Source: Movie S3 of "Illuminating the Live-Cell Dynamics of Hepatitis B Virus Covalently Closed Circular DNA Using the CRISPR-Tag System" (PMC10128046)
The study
The authors make circular viral DNA (recombinant cccDNA) carrying a short CRISPR-Tag, transfect it into living human liver-derived cells together with guide RNAs, and follow it by fluorescence microscopy.

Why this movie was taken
It is part of the work on tagged episomes in cells going through mitosis. The cells are DI-3, a HepG2-derived clone expressing dCas9 that recruits many GFP copies to the tag; tagged episomes show as green spots over a diffuse green nuclear background from unbound protein. H2B-mCherry (red) labels chromosomes. Four panels: top left, wild-type HBV; top right, HBV(ΔX), which cannot make the HBx protein; bottom left, wild-type duck HBV (DHBV); bottom right, a tagged prokaryotic plasmid. Each frame is a maximum projection of a z stack (20 steps, 0.5 µm apart), one stack every 10 min; the printed clock runs from 0 to 440 min. Cells can be thicker than the imaged depth, so some spots may be missed during mitosis. Scale bar 10 µm.

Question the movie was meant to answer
What happens to each kind of episome when the cell divides, and does it differ between the four?

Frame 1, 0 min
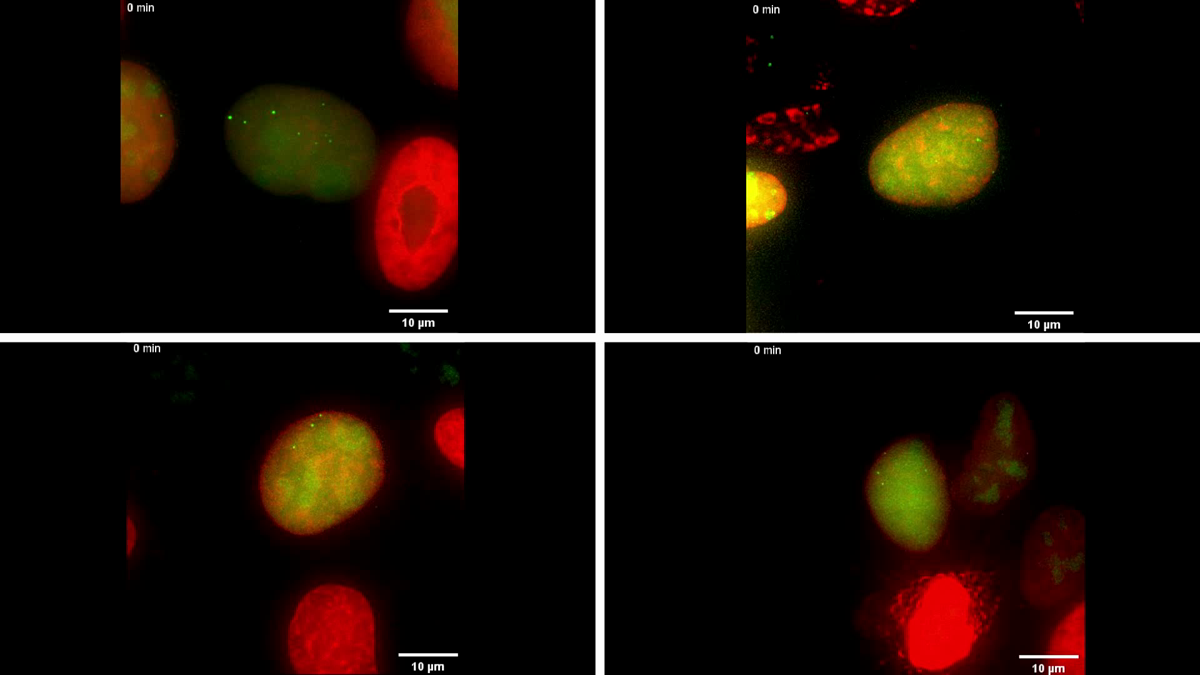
Each central cell carries small circular episomes in its nucleus, and the movie asks how these circles, which lack centromeres, fare when the nucleus is dismantled. Chromosomes are pulled to daughters through kinetochores. An episome cannot be, so once the nuclear envelope opens it must either ride on chromatin, as EBV and papillomavirus genomes do through viral tethering proteins, or drift with the cytoplasm and risk exclusion from the new nuclei. The four circles test what matters: HBV with or without HBx (which, in other work, destroys the Smc5/6 complex that binds and silences episomes), a related avian virus, and a bacterial plasmid as the non-viral comparison.

All four cells are now in interphase. H2B-mCherry fills smooth oval nuclei without condensed chromosomes, and unbound GFP stays inside them, so the envelopes are intact. Some GFP-rich, H2B-poor patches are probably nucleoli, where dCas9 fusions often collect. The wild-type HBV nucleus holds roughly seven spots of unequal brightness, the DHBV nucleus about three, and the HBV(ΔX) and plasmid nuclei only a few faint ones. Many appear near the nuclear rim, though projection hides their depth. A spot may be one episome or several clustered, and starting numbers probably reflect transfection and labelling as much as biology.

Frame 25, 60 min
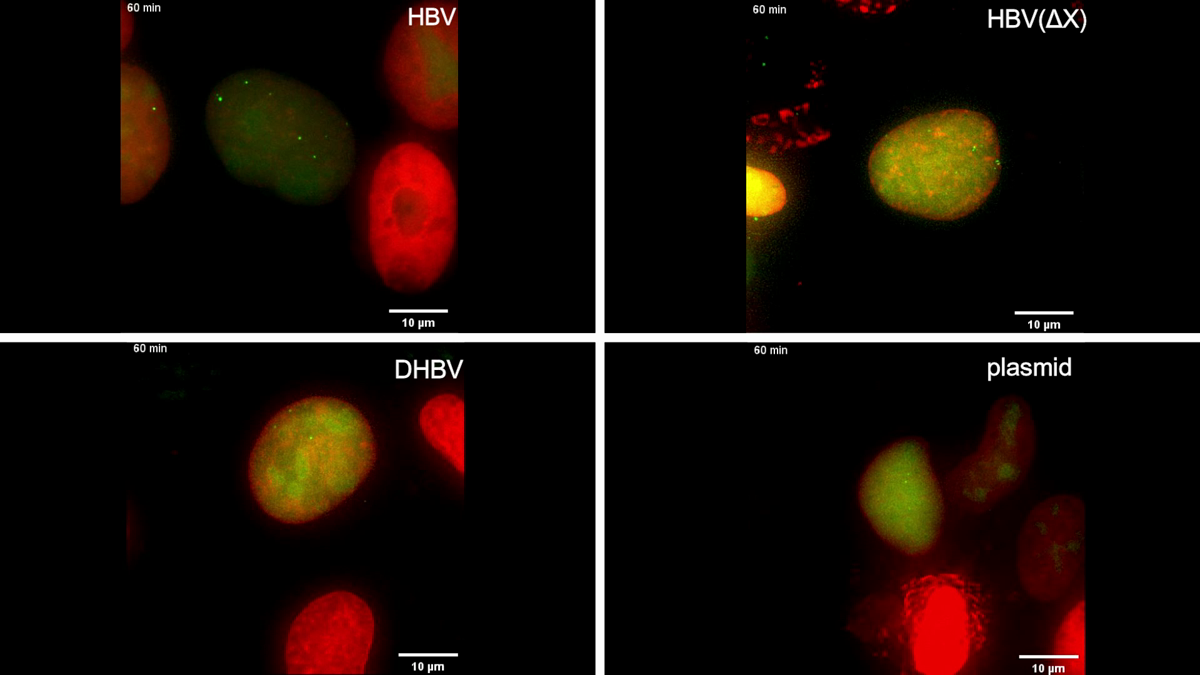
All four cells remain in interphase, with unbound GFP still held inside intact nuclei and no condensed H2B-mCherry chromosomes. The hour therefore shows how the episomes behave before division.

In the wild-type HBV nucleus, the circles largely keep their neighbours between successive 10 min stacks instead of scattering, and the group turns as the nucleus tilts. The spacing is not rigid, though: the distance between the two brightest spots near the nuclear edge shrinks unevenly from about 7 to 5 µm over the hour. That could be local movement of the episomes or the nucleus rolling under a projected view. Such limited wandering would suit circles held by chromatin, but crowding alone could also confine them, so tethering is not shown. About five or six spots are now clear; faint ones come and go, so this is not evidence of loss.

The HBV(ΔX) nucleus has rounded somewhat, and the plasmid nucleus has become more angular. Neither change by itself signals mitotic entry.

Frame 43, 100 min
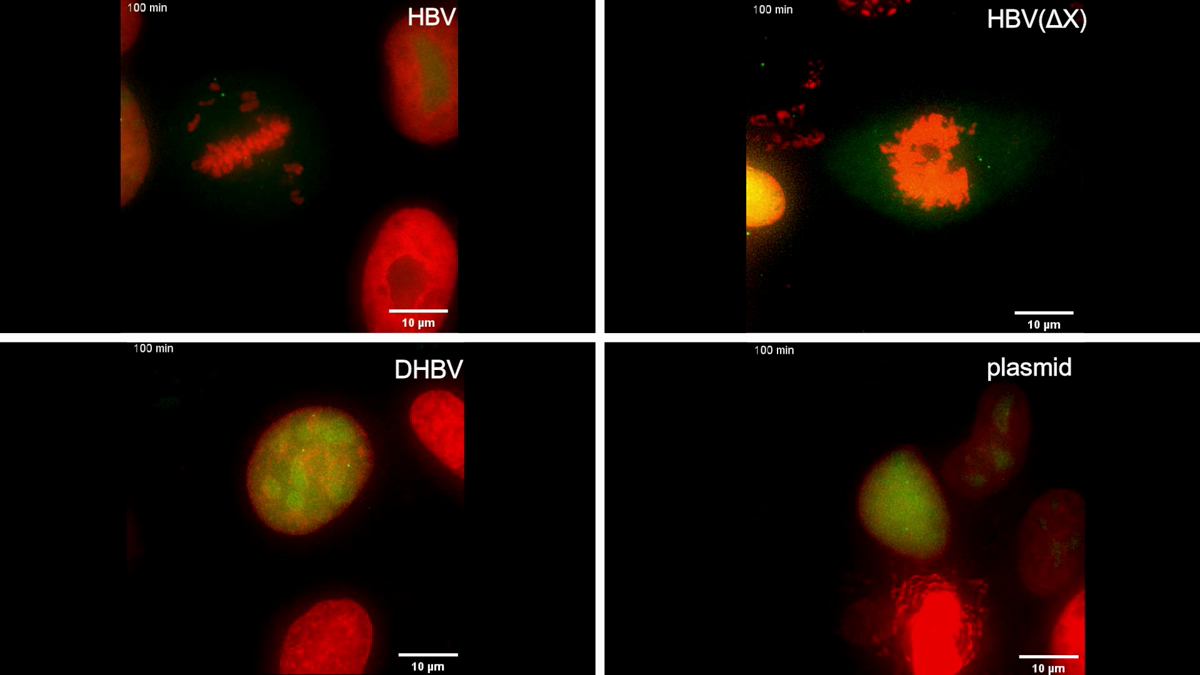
The two HBV cells enter mitosis, releasing their episomes from the nucleus. In the wild-type cell, the envelope opens between 70 and 80 min: H2B-mCherry resolves into condensed chromosomes and unbound GFP disperses into the cytoplasm. Spindle microtubules presumably then gather most chromosomes through their kinetochores, forming a plate by 100 min, with several still uncongressed on either side. The HBV(ΔX) chromatin coarsens by 90 min, suggesting prophase, and is a prometaphase-like ring by 100 min.

The episomes do not follow the chromosomes onto the plate. At 80 min the wild-type spots lie on and around the chromatin; by 90 min one is well outside it, and at 100 min the clearest sits among uncongressed chromosomes. Two or three HBV(ΔX) spots lie just beside the ring. They could be free or loosely attached to chromosome arms; projection cannot tell. Fewer visible wild-type spots may reflect the cell rounding beyond the imaged depth, not loss.

The DHBV and plasmid cells remain in interphase.

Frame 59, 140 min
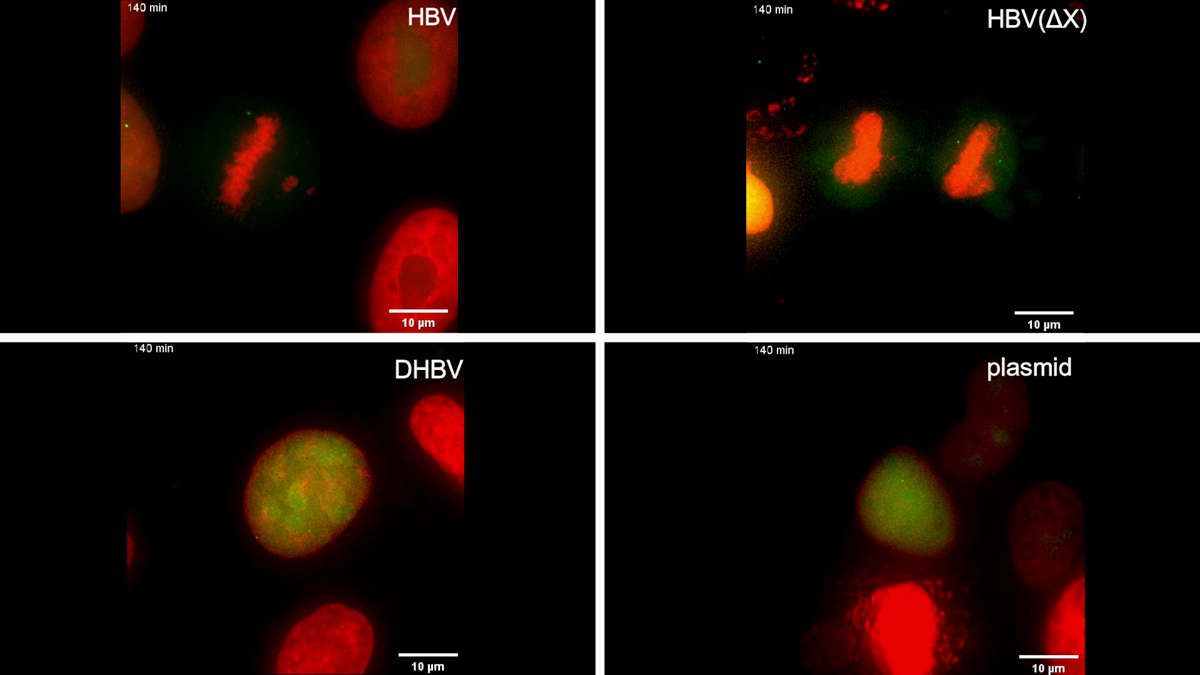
The HBV(ΔX) cell divides, and its visible episomes all go to one daughter. Its chromosomes align by 110-120 min, the sister sets have separated by 130 min, and by 140 min cytoplasmic GFP lies in two bodies, so the furrow has largely or fully closed. The episomes lay on one side of the plate before anaphase. At 130 min spots flank that side's chromosome set, one toward the midzone and two toward the pole, and at 140 min two lie beside its chromatin, one on each face. Such one-sided inheritance suits circles that follow whichever half of the cell holds them, though loose chromatin attachment remains possible and the other daughter may hold unseen copies. Unbound GFP is still cytoplasmic, so nuclear import has not recovered and nuclear re-entry is undecided.

The wild-type HBV cell stays in metaphase, its plate turning while chromosomes remain unaligned; the spindle checkpoint is probably delaying anaphase. A spot persists off the plate. One cell cannot link this delay to HBx.

The DHBV and plasmid cells remain in interphase. The DHBV spots fade while the nucleus is still intact, from about three at 100 min to at most a faint one at the rim by 140 min. Nuclear GFP falls only slightly, so these circles have lost label, moved beyond the imaged depth or been lost before mitosis.

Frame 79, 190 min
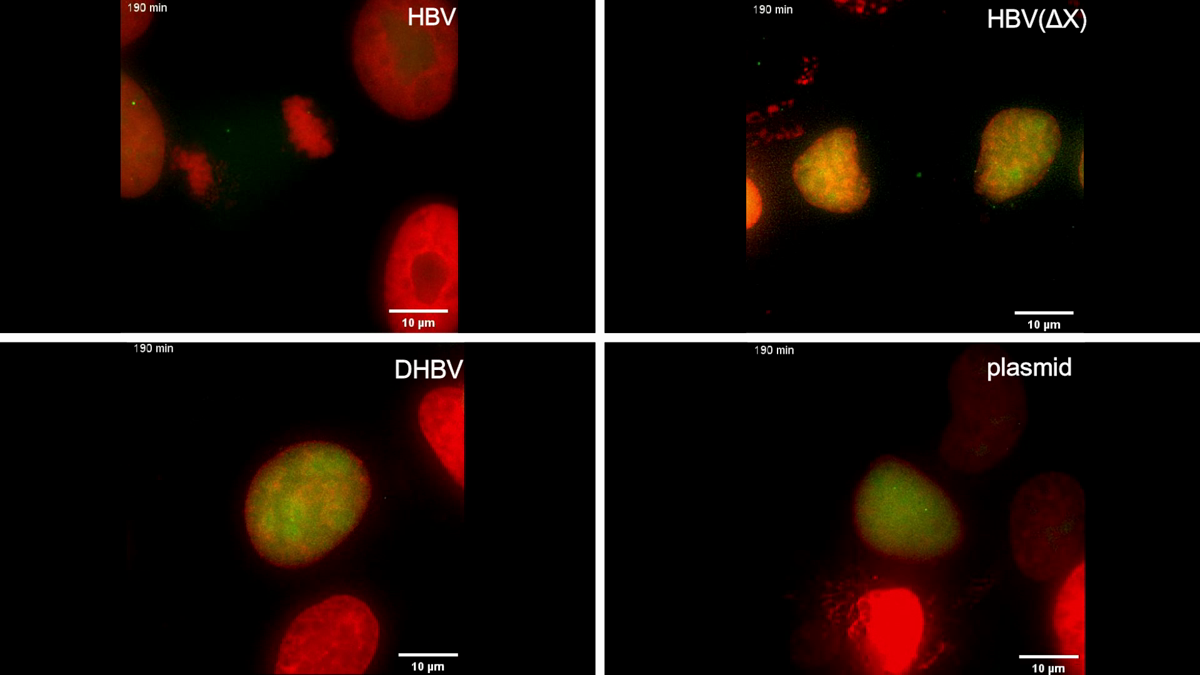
The HBV(ΔX) daughters rebuild their nuclei and leave most of the visible episomes outside. By 160 min the chromatin is decondensing and unbound GFP is returning to it. By 170 min the cytoplasm is nearly cleared, so nuclear import works again and the envelopes are probably sealed. Two or three spots remain beside or at the edge of one daughter's nucleus through 190 min, the clearest about 1 µm outside it. These circles therefore reached a daughter cell but were not gathered into its new nucleus, arguing against firm chromatin tethering. Fainter copies inside could be hidden by the returning GFP. Another spot grows in place midway between the daughters from 140-150 min, and no tracked episome leads to it, so it is more likely GFP trapped at the midbody than a stranded episome.

The wild-type HBV cell enters anaphase between 170 and 180 min, ending its long metaphase. At 170 min at least one chromosome still lies several micrometres off the plate, so it aligned within the next few minutes or the cell slipped past the checkpoint; 10 min stacks cannot tell. The sets are well apart by 190 min, with stray chromatin near one. An episome spot that stayed off the plate throughout metaphase now lies between them, several micrometres from the nearer set.

The DHBV and plasmid cells remain in interphase.

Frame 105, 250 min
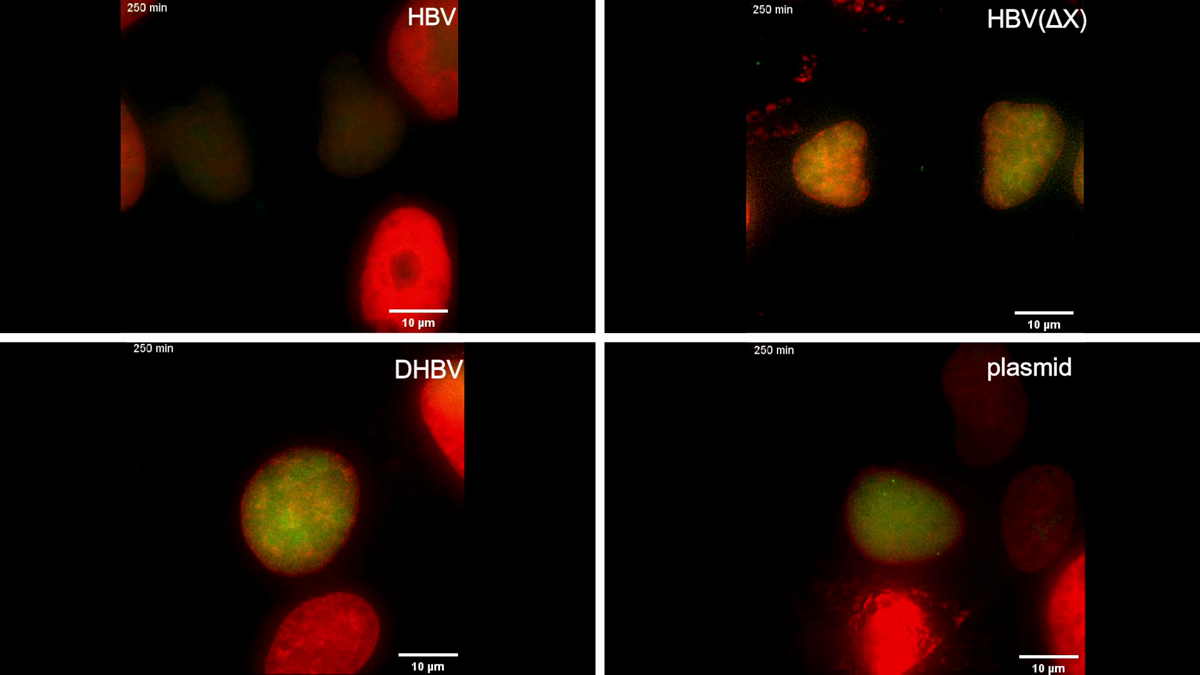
The wild-type HBV cell leaves mitosis and rebuilds two nuclei, and its most trackable episome goes with one of them. By 210 min its H2B-mCherry has spread from compact chromosome sets into dim, lobed nuclei. Unbound GFP is about twice as strong in the nucleus as around it by 220 min and keeps concentrating to 250 min, so import through new envelopes has probably resumed. The spot that lay between the chromosome sets is at the edge of one set at 200 min and overlies that daughter's nucleus, 2-3 µm inside its outline, at 210 and 220 min. It could be inside, above or below, because projection removes depth, and it is no longer visible from 230 min. Exclusion is therefore not shown for this circle, and neither is re-entry. A diffuse GFP patch appears just outside this nucleus at 230-240 min.

Two of the HBV(ΔX) spots outside the daughter nucleus are not seen after 190-200 min. One keeps appearing just outside or at the same nuclear edge, about 1-2.5 µm away, until at least 240 min. No spot is seen entering a nucleus. The vanished DNA could be degraded, lose its label or move beyond the imaged depth; fading alone does not show destruction. The GFP at the presumed midbody weakens by 240-250 min.

The plasmid cell remains in interphase with a few spots still nuclear. The DHBV chromatin is beginning to look mottled at 250 min, an early sign of prophase.

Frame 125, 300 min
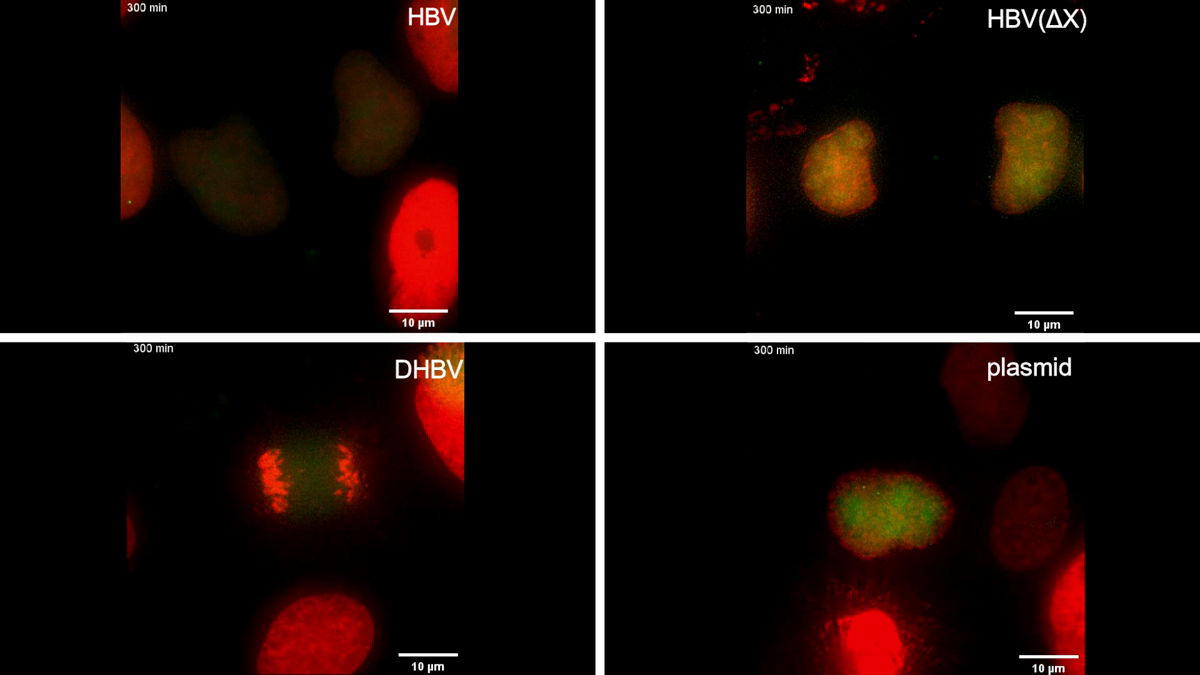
The DHBV cell goes from prophase to anaphase. Its H2B-mCherry coarsens strongly by 260 min. By 270 min the chromosomes are condensed in a prometaphase ring and most unbound GFP has dispersed, so the envelope has opened. A few stragglers remain at 280 min, the plate is tight by 290, and the sister sets are apart by 300. This swift alignment contrasts with the long metaphase of the wild-type HBV cell, but single cells cannot tie that to the virus. The DHBV circles had already become hard to see in the intact nucleus, and no spot can be followed onto either chromosome set, so this mitosis cannot show how they segregate.

The plasmid cell is probably in prophase by 300 min: its chromatin coarsens toward the rim and the nucleus becomes lobed, perhaps pulled by microtubule motors. GFP and about two clear spots remain nuclear.

The HBV and HBV(ΔX) daughter nuclei keep expanding or reshaping. One HBV(ΔX) spot still appears at or just outside its daughter's nuclear edge through 300 min, more than two hours after import resumed. That supports an episome stranded near the nucleus, although one at the rim cannot be assigned to either side by projection.

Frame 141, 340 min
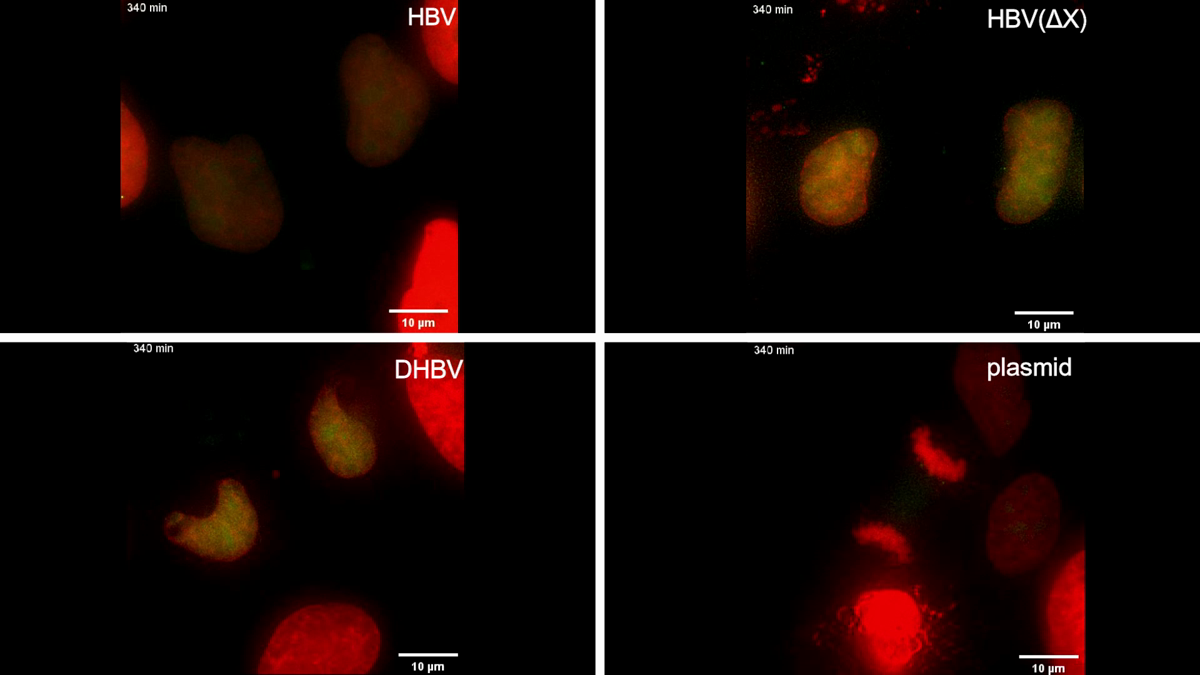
The plasmid cell opens its nucleus and sends its visible plasmids with one chromosome set. Between 300 and 310 min unbound GFP disperses; the chromosomes form a plate by 320 min and the sisters are apart by 340 min. One spot stays beside the chromosomes at 310-330 min without joining the plate, with a second, fainter one seen in some stacks. At 340 min two spots lie on the midzone-facing edge of the same set. They are probably the same circles, though 10 min gaps leave that open. Two circles going one way can happen by chance if they simply sit in that half of the cell, and their closeness to chromatin does not show attachment.

The DHBV cell finishes dividing and rebuilds two nuclei. Its chromosome sets move further apart by 310 min, then bend into crescents, perhaps around the spindle poles. Unbound GFP is still mostly outside the chromatin at 320 min, begins to enter at 330 min and fills both nuclei by 340 min, so import has resumed and the new envelopes are probably largely sealed. This takes about as long after anaphase as in the HBV(ΔX) cell. No discrete DHBV spot is evident in either nucleus or beside them, so neither re-entry nor exclusion is shown. The small H2B-positive dot between the daughters may be a chromatin fragment.

A spot still sits at the edge of one HBV(ΔX) nucleus through 340 min. The wild-type HBV daughters show no clear episome.

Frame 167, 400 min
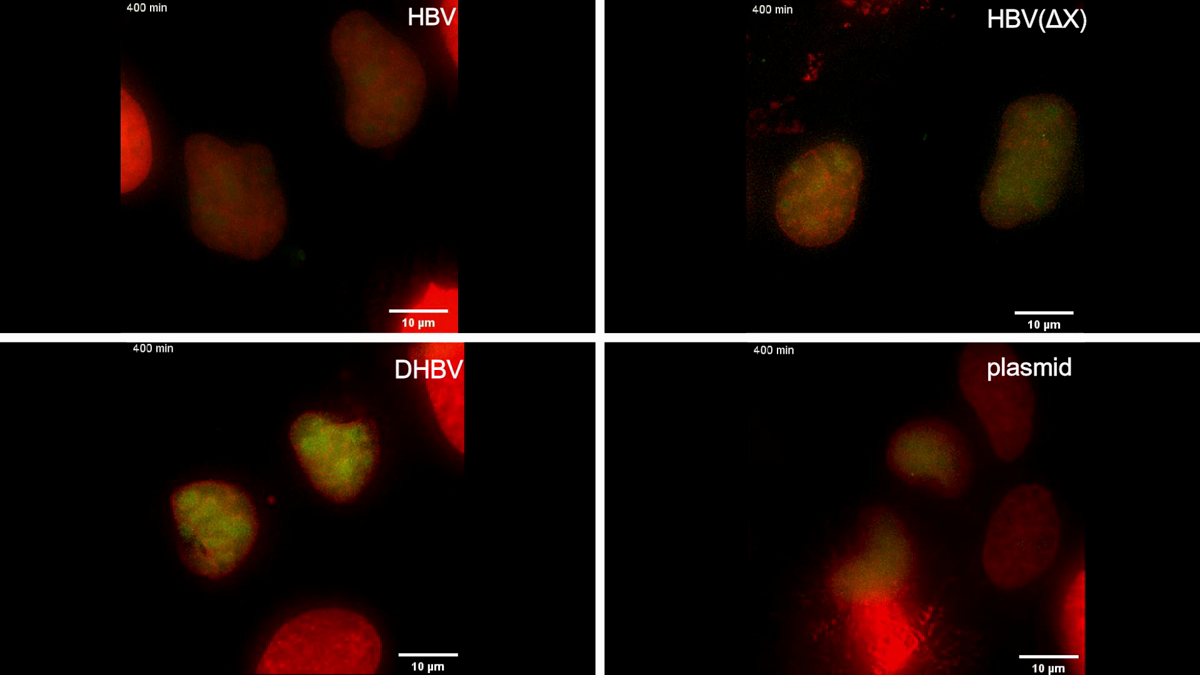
The plasmid cell leaves mitosis and rebuilds two nuclei, and one plasmid spot stays with one of them at its edge. Its chromosome sets bend into crescents by 350 min and decondense into rounded masses by 360-370 min. Unbound GFP appears weakly in both nuclei by 370 min and keeps concentrating to 400 min, so import has resumed, roughly as soon after anaphase as in the other cells. One of the two spots that reached this daughter overlies the edge of its chromatin from 350 min. It lies about 1 µm outside the GFP-filled region at 380-390 min and overlaps its margin at 400 min; the other is last seen at 350 min. A circle caught at the rim could be just inside or just outside the envelope, so its fate is undecided. A brighter, elongated GFP spot appears midway between the daughters at 350 min and fades by about 380-390 min. No tracked plasmid leads to it, so it is probably GFP at the midbody.

In the HBV(ΔX) daughter that received the episomes, a spot that had lingered at the nuclear edge is no longer seen there after about 350 min. From about 360-370 to 400 min a sharp spot instead overlies the nucleus. It may be the same episome lying above, below or inside the nucleus, or another copy revealed as background GFP declines. Re-entry is possible here but not shown.

The DHBV nuclei expand and partly fill their indentations, probably as import and chromatin decondensation swell them; no clear episome appears. A faint GFP patch persists outside one wild-type HBV nucleus, possibly an excluded episome, though it is too diffuse to identify.

